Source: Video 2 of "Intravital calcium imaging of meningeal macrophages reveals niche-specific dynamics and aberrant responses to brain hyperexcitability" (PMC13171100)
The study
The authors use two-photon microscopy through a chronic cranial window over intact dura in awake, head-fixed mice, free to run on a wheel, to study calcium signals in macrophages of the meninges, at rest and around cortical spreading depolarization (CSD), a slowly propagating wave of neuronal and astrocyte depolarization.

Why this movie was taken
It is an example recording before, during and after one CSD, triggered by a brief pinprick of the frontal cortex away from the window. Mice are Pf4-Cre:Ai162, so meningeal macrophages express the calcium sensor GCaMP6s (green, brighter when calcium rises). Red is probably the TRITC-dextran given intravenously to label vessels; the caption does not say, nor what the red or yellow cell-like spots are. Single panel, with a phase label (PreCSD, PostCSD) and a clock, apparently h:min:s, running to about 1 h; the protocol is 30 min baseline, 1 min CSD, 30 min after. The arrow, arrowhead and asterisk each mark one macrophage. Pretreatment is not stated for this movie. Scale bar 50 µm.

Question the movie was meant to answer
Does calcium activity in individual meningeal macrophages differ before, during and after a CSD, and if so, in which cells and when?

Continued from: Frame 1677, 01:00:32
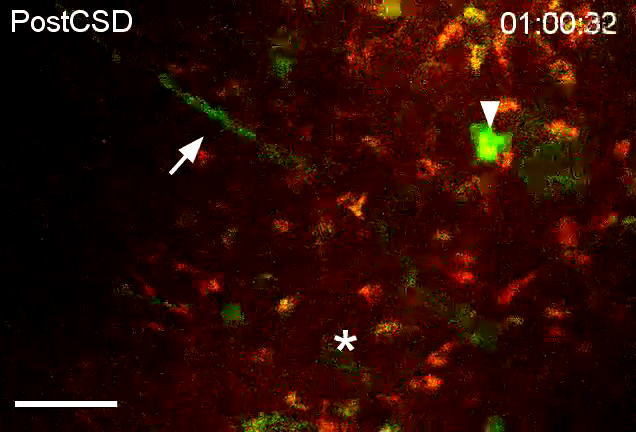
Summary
Meningeal macrophages sense local mediators and mechanical change, and GCaMP6s reports the resulting cytosolic calcium. Before CSD the cells mostly signalled independently. The asterisk cell fired repeatedly, often 2-3.5 min apart, the arrow cell stayed bright and the arrowhead cell dim. A pair beside the arrow cell lit up together at 18:33 and 22:50, with the lower-left cell following about half a minute later.

By 30:04, several separated macrophages had high calcium together, including the arrow and asterisk cells. The branched macrophage, the arrow cell's neighbour and others joined by 30:13. Most fell to half by 30:43-30:50, and a few late cells fired until 31:08. ATP or other CSD-released mediators could cause this, but the meninges sheared by 5-16 µm at the same moment, so mechanical activation is possible.

Afterward the cells diverged. The asterisk cell resumed cycling with a peak at 33:34 and fired until 55:03. The arrow cell weakened progressively. The arrowhead cell returned to its baseline level, fired once briefly at 42:16, and then fired large transients from 52:36 to 1:00:32. From about 42:00 a diffuse dextran-like haze built up to twice its level, which may report plasma leakage.

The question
The movie answers partly. Calcium activity clearly differs between phases, and differently in each cell. The asterisk and arrow cells rise acutely (29:59 against 30:04-30:36). The asterisk cell then returns to baseline-like cycling (33:34-55:03), while the arrow cell declines (dim at 1:00:32). The arrowhead cell shows no acute response but fires repeatedly from 52:36, unlike its baseline.

The movie cannot establish that CSD caused each change. It shows one animal without a sham pinprick, the wave itself is not visible, and the tissue did not return to its earlier plane, since the branching vessel stayed much fainter. In the companion recording without CSD, many macrophages also light up together for about three minutes, so synchrony alone is not proof. The CSD event differs in being recruited within about ten seconds, at the expected time, and ending within a minute. Focus change could explain part of the arrow cell's loss and the steady compact cell above it, and chance could explain the late arrowhead activity.

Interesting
1. Baseline clusters recruited the same macrophages more than once, with the lower-left cell following (18:33-19:46 and 22:50-23:39, and probably 1:12-2:25). The pair also fired separately at 13:17-14:17, and in the CSD the broad cell stayed silent while its partner fired. This could reflect a local ATP release site or loose cell-to-cell signalling. Confidence is moderate for recurrence and low for coupling. Test cross-correlation against shuffled traces, add an ATP sensor, and block purinergic receptors or gap junctions.

2. A curved structure around the bend of the branching vessel lit up by 30:08, filled progressively and was gone by 30:22, much faster than the other responders. Perivascular macrophages may sense CSD-linked vessel movement or potassium. Confidence is low to moderate, because tissue was shifting and Pf4-Cre also marks platelets (PMC8037568). Test with fast volumetric imaging, simultaneous vessel diameter, a platelet label and a calcium-insensitive reference protein, with and without mechanosensitive channel block.

3. The diffuse dextran-like signal doubled between 42:00 and 1:00:32, while dextran-laden bodies and the vessel along the arrow cell did not brighten, and the arrowhead cell's large transients began during this rise. Plasma leakage, known after CSD in other work (PMC9065921), could deliver activating factors to macrophages. Confidence is moderate for the rise, low for leakage and very low for a causal link. Test with depth stacks, two tracer sizes, sham pinprick, and block of neurogenic extravasation.

